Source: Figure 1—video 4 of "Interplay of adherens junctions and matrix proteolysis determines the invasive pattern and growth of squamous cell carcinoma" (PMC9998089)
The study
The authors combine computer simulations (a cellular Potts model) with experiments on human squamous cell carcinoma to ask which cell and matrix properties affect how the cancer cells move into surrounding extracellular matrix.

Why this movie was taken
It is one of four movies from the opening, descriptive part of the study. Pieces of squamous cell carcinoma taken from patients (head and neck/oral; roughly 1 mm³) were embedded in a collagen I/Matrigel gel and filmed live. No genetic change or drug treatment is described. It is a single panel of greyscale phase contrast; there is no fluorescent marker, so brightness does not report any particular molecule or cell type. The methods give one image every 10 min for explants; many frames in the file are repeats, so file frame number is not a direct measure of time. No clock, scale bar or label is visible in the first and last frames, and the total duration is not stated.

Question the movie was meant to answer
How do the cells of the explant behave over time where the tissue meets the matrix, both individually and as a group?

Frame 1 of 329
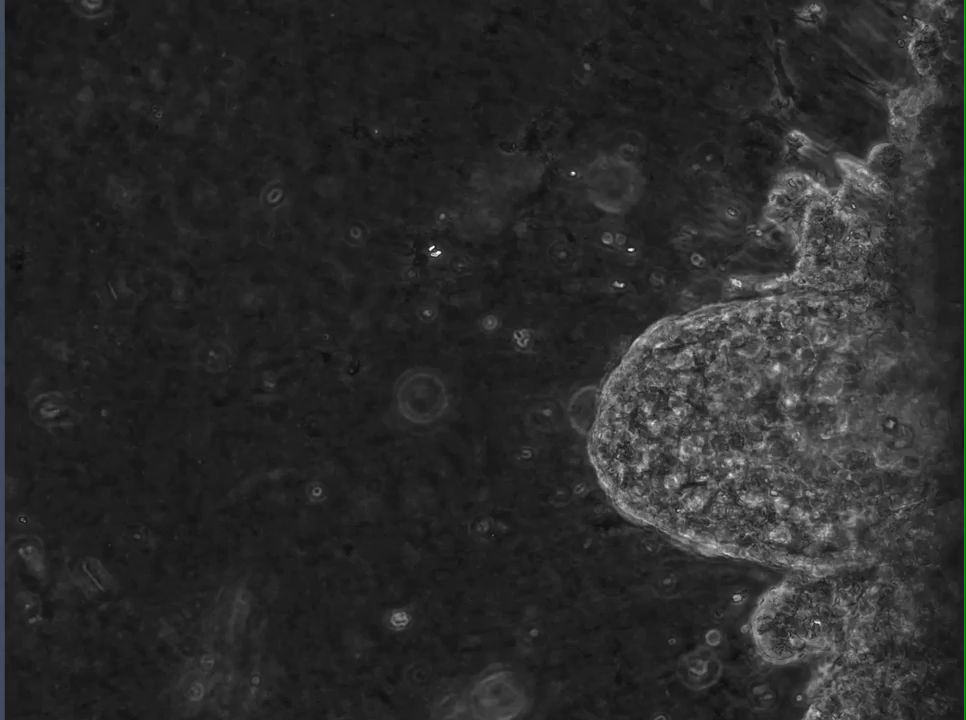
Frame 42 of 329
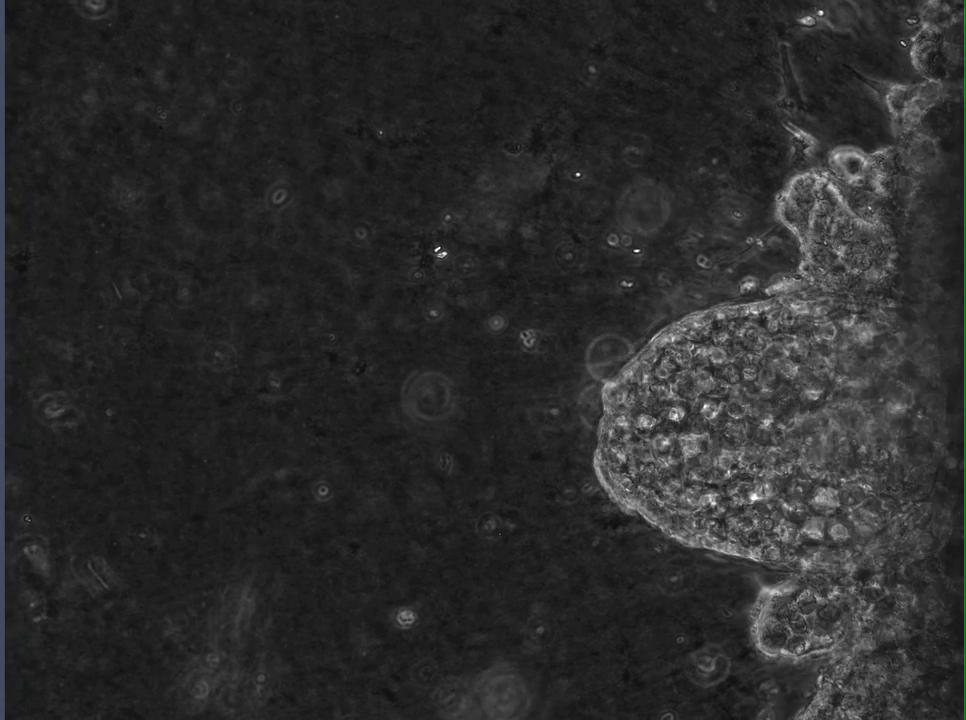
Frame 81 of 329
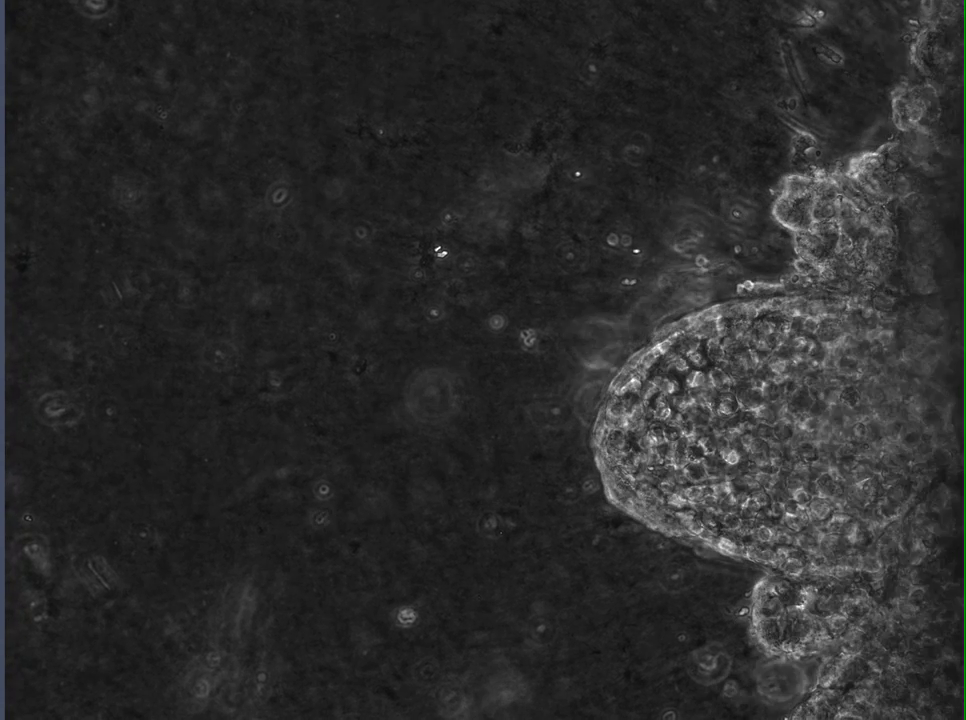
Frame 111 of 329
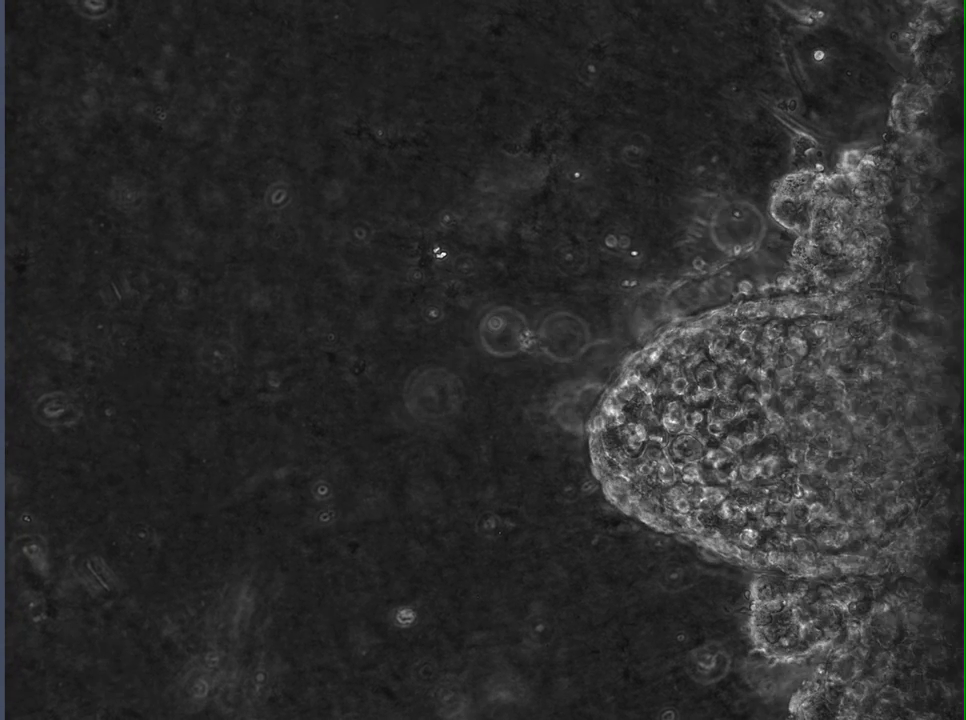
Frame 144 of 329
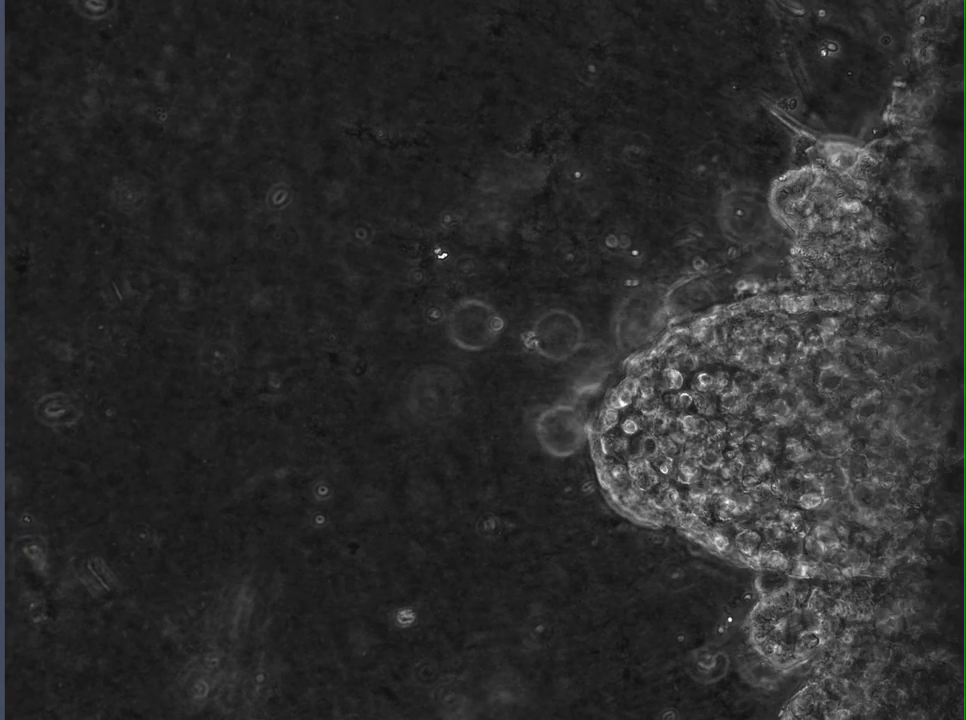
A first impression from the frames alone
A ring-like body already out in the gel moves inward to the tumour before any outward excursion. SEEN: A faint ring stands off the upper side lobe at frames 1-19. It is closer to the upper cleft at frames 38, 47 and 56 and is beside the shoulder haze by about frames 66-84. By eye this is at least one ring width, while bright debris nearby stays put. A ring is again visible in the cleft at 103-112, though continuity through the haze is uncertain. The notes treat rings mainly as bodies leaving or accumulating. KNOWN: tumour explants can contain immune and stromal cells that crawl both ways. INFERENCE: some bodies gathering at the margin may be arriving from the gel, perhaps by chemoattraction, so the rise in ring number is not automatically shedding or invasion. Slow inward matrix creep is a weaker alternative because the debris does not follow.

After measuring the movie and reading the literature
One loose cell moves inward; more move outward
In a film of a patient tumour piece in gel, one faint ring, probably the blurred image of an out-of-focus cell, drifts about 140 pixels toward the tumour edge, but it is the only clear inward traveller, most rings that move go outward, and nothing shows it was attracted.

The first reader saw a faint ring in the gel approach a patient tumour explant, and suggested that some bodies at its margin arrive by attraction instead of leaving.

No test of attraction was possible: the movie has no marker, z-stack or known gradient, and there is one inbound ring. The count also leans the other way. Of 24 ring-track fragments over the gel, 2 move inward by more than 20 px and are probably the same ring, 8 move outward, and 14 change less.

The inward movement itself is real. The movie has 111 distinct images. The ring goes from (610,182) to about (752,214) by frame 138: 139 px net after drift correction, bringing it from 139 to 20 px off the original outline. Nearby specks moved 4-11 px, and a ring of the same size moved 2 px over frames 1-63. The path score, 6.68, exceeds all 10 time-shuffled orders (4.01-4.29), which supports a continuous object but says nothing of direction. Against continuity, the ring is lost in haze at frames 75-84 and 96-99 and its size cannot be fitted there. It returns on the path both times, so one cell is very likely, not proven. Its movement starts before the first clear outward ring moves, but it may have left the explant before filming.

The rings are probably not cell outlines. In an unbiased size search, 63 of 66 detections had radius 22-24 px, and rings pass through each other transparently. That fits defocus halos of cells at one depth. Published work shows such rings around off-focus cells in gels and uses ring size as a measure of defocus. Depth here is untested, so being beside the lobe in the image does not show contact or entry.

In video 1, 10 fragments go inward, 34 outward and 86 change less than 40 px, and a few inward-moving cells are visible by eye. Videos 2 and 3 were not tracked. Speed, about 0.35 um/min, is well below that of T cells in human tumour slices; slower immune cells, fibroblasts and cancer cells remain possible.

The source paper reports two-way movement inside invading structures; Fig. 1c shows rings but tracks none of this area. Near-equal inward and outward steps by loose cancer cells are published for spheroids. What remains is one long inward run by one unidentified cell: a caution that not every ring at the margin was newly shed, not evidence of recruitment.

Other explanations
1. Immune or stromal cell attracted to the tumour: about 5-10% as specific cause (a subset of the preferred reading). For: straightness 0.72. Against: 1 ring in against 8 outward fragments; no marker; speed about 0.35 um/min, well under the 3.3-6.5 um/min medians of resident T cells in human tumour slices (PMC4600956). Slower cell types remain possible.
2. Cancer cell that left before filming and wandered back: perhaps 30-40%, a guess, also a subset of the preferred reading. Retrograde movement is reported inside invading structures. Untestable here.
3. Matrix creep or drift: about 2%. Specks 4-11 px and same-radius still ring 2 px, against 139 px. Local creep near the cleft at the ring's own depth was not measured directly.
4. One ring fading and another appearing: about 8%. For: gaps at 75-84 and 96-99. Against: reappearance on the path with similar radius; frames 1-72 alone give about 95 px raw displacement.
5. Focus change imitating motion: about 2%. Radius stays about 23-25 px when crisp and a second ring stays still.

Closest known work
Nearest: PMC12369984 (opened): MDA-MB-231 spheroids in 3D collagen; blebbing cells make nearly equal outward and inward radial steps. Same: loose cancer cells near a tumour mass move both ways. Differs: cell line, known cell type, short steps. What is left as new: one long inward run by one unidentified cell beside a patient SCC explant.
PMC9998089 (source, opened): two-way movement inside invading structures, not loose cells in the gel.
PMC3137636 (opened): off-focus phase-contrast rings of cells in gels; same optics, no explant.
PMC4659942 (opened): ring diameter and defocus; bacteria.
PMC4600956 (opened): resident T cells in human tumour slices; labelled, faster, not in gel outside an explant.
PMC8249923 (title and abstract opening only): immune cells in head and neck tumour explants.

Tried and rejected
Nearest-peak tracking lost the ring after frame 72 and locked onto debris near (645,241); replaced by a best-path tracker with a shuffle null. The same tracker from the same start on a later block of images scored 4.20, as low as the shuffles. Hand-picked radius guesses gave poor fits for several rings (R = 6, 11, 16, 17), including the still ring, whose later detections read R = 23; the unbiased search replaced them. The link tracker broke this ring into two fragments. Tracks with x above 800 lie over tissue and were ignored. The automatic outline is poor at the right. Video 1 fragments are not cell counts, and its explant edge was set as a straight line. My first draft said ring number reflects a balance of arrivals and departures; the count (8 out, 1 in) does not support that and it is withdrawn.

